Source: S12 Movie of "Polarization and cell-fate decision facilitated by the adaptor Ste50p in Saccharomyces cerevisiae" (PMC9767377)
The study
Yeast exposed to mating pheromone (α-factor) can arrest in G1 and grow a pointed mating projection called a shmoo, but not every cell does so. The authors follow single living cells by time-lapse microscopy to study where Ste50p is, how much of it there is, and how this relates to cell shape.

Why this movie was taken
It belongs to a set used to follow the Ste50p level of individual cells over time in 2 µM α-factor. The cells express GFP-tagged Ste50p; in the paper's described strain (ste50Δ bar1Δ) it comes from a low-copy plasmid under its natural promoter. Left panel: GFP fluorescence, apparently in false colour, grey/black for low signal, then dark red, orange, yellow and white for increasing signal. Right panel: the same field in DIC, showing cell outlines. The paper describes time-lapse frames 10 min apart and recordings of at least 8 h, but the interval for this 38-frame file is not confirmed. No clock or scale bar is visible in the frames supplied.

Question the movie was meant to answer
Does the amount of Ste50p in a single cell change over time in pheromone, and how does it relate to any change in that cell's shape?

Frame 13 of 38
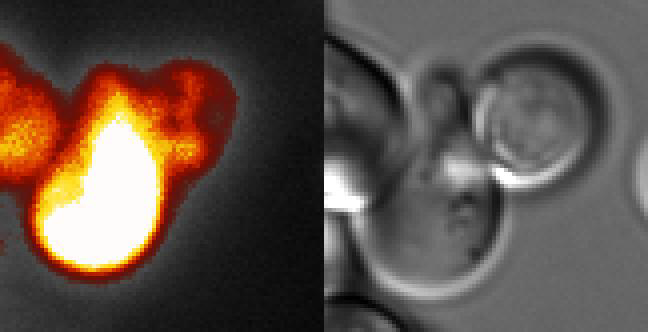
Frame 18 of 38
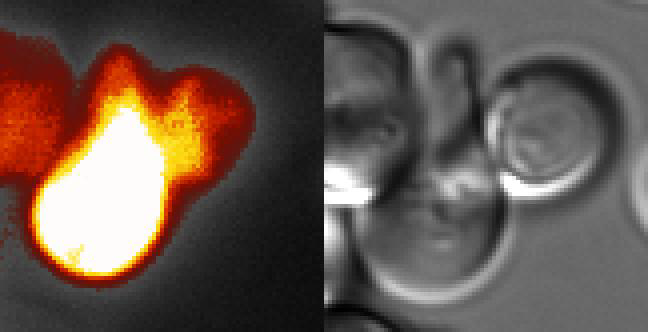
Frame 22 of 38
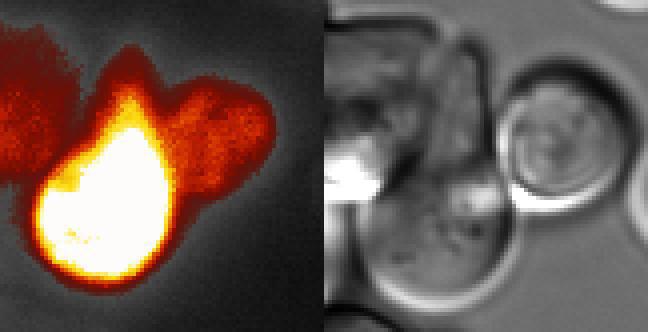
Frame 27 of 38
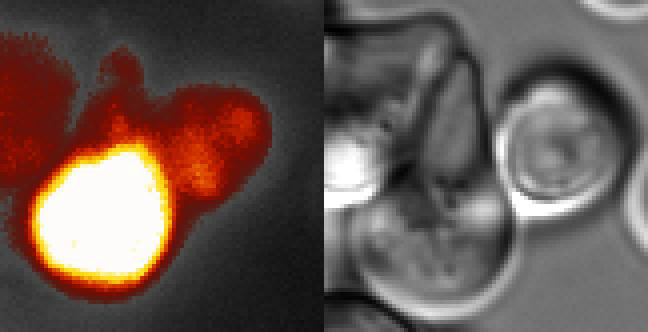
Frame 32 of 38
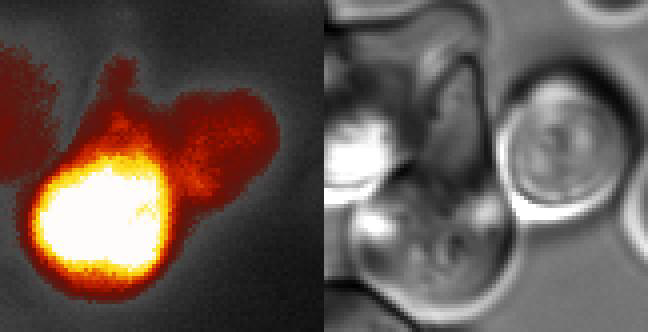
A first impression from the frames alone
A Ste50p-poor region seems to pass from body to projection, emptying the projection as the body refills. In the frames, a dim notch lies at the pole opposite the projection at frames 20-21. At frame 22 that notch is mostly gone and a dim notch lies at the shoulder near the large neighbour. At frame 23 the shoulder has filled while the projection's base narrows to a tongue on one side, and by frame 24 most of the projection is dim. DIC then shows a smooth, lens-shaped compartment there. The reciprocal change suggests a vacuole moved into the projection and pushed cytoplasm back into the body, rather than local Ste50p degradation. It comes just as extension slows, so it could be a consequence of stalled growth or could limit cytoplasm at the tip. The path is inferred, because separate vacuoles could produce each notch.

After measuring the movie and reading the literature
Shmoo empties, but no travelling vacuole shown
In this one cell a tagged signalling protein leaves the mating projection over about five frames around the time it stops growing, as the paper already reports for other cells, and a vacuole travelling into the projection was neither tracked nor ruled out.

What cannot be tested comes first: this movie has no vacuole marker and no inert cytosolic marker, so it cannot show what replaces Ste50p in the projection.

A pheromone-treated yeast cell grows a mating projection. The first reader saw it empty of Ste50p-GFP while a dim patch seemed to pass from the far pole, past the shoulder, into the projection, and proposed an entering vacuole.

The emptying is real in this one cell. Mid-projection signal, as a colour rank, falls from 417 at frame 19 to 138 at frame 24 and 114 at frame 25. The tip stops advancing at about frame 20-21, by eye. Neighbours also dim, by 15% and 26% against 61%, so part of the fall may be general.

The order of dips is also real. The pole refills at frame 22 as the shoulder dips from 536 to 457, then recovers to 568 at frame 24. But a dim shoulder patch is detected in 17 of 17 frames from 9 to 25, partly perhaps the cell edge, and pole notches recur. No unique moving object can be tracked. The body is displayed at saturation, so small changes make notches appear or vanish and overall refilling cannot be measured. The smooth lens taken for the vacuole is already visible at frames 17-21, while its lower half is bright.

Other movies: the projection empties in 3 of 5 (S8 and S9 by eye, S10 measured); S11 could not be scored and S7 did not show it clearly. In the one cell with a clear dark disc, S10, the disc stays in the body by eye while the bulb falls from 677 to 235 over frames 27-33. So in that cell the visible disc did not move in; its clipped body could hide a parallel fall.

The paper reports that cytoplasmic Ste50p retracts when extension stops, including in single-shmoo cells, and Fig 3 plots it. The passages read mention no vacuoles; images of S3 and S4 Figs could not be displayed.

Several signs still favour a vacuole: the brief shoulder dip, a granule at the projection base at frames 22-23, a sharp lower border by frame 24, and a faint GFP cap at the tip at frames 28-30. Tilt out of the thin light sheet is another possibility. Seven searches of titles and abstracts found no paper on a vacuole emptying a shmoo. I judge the emptying already reported, the travelling route unsupported, and vacuolar exclusion possible (about one in four) but untested.

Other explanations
Probabilities are for the main cause and exclusive.

1. A vacuole or other cytosol-free compartment already in, or growing in, the projection excludes cytoplasm: 20%. For: smooth interior, sharp border by f24, tip cap at f28-30. Against: smooth lens present at f17-21 before emptying; S8 and S9 projections equally smooth, though those also empty, so smoothness does not discriminate.

2. The specific route pole, shoulder, projection: 5%. For: order of dips at f20-23. Against: shoulder patch in 17 of 17 frames f9-25, recurrent pole notches, 10 min described interval, clipping.

3. Projection tilting out of the inclined light sheet: 15%. For: the large neighbour presses on it and its DIC edges change over f18-26; neighbours dim too. Against: DIC outline stays sharp, tip cap stays visible, larger drop than neighbours.

4. Local Ste50p loss or degradation: 5%. Single channel cannot exclude it. The bodyward front is weak evidence against, because uniform dimming of a graded signal also moves a threshold front.

Bleaching or display rescaling is unlikely to be the sole cause, given the neighbours.

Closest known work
Nearest: PMC9767377 itself (keyword passages and Figs 3-5 opened): same Ste50p retraction at the end of extension in sibling cells. What is left as new is only the untested idea of a vacuole filling the projection. PMC7650813 (opened by keyword) and PMC5043577 (opened by keyword): mating-yeast papers, no match for vacuole. PMC4586482 (opened by keyword): vacuole and cell cycle, no match for shmoo or pheromone. PMC11974856 and PMC11586526 (not opened; search openings): Vac17/Myo2 vacuole transport in budding. Seven searches gave no paper on a vacuole emptying a shmoo; they match titles and abstracts only, so this is weak evidence.

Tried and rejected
One moving notch: no unique track. Conservation between projection loss and body gain: body clipped. DIC smoothness as a vacuole signature: not specific. First drift estimate, phase correlation, followed the neighbours; replaced by template matching on the body outline, correlation 0.73-0.96 for f8-38 apart from the reference f22. S10 automatic vacuole area took in the cell rim and grew as the body dimmed, and one frame (f36) was mis-segmented, so disc position was judged by eye. Tip-cap contrast is small on the axis profile (about 125 against 107 at f24-25) and near the grey-to-red colour switch, so it rests on the brightened view.

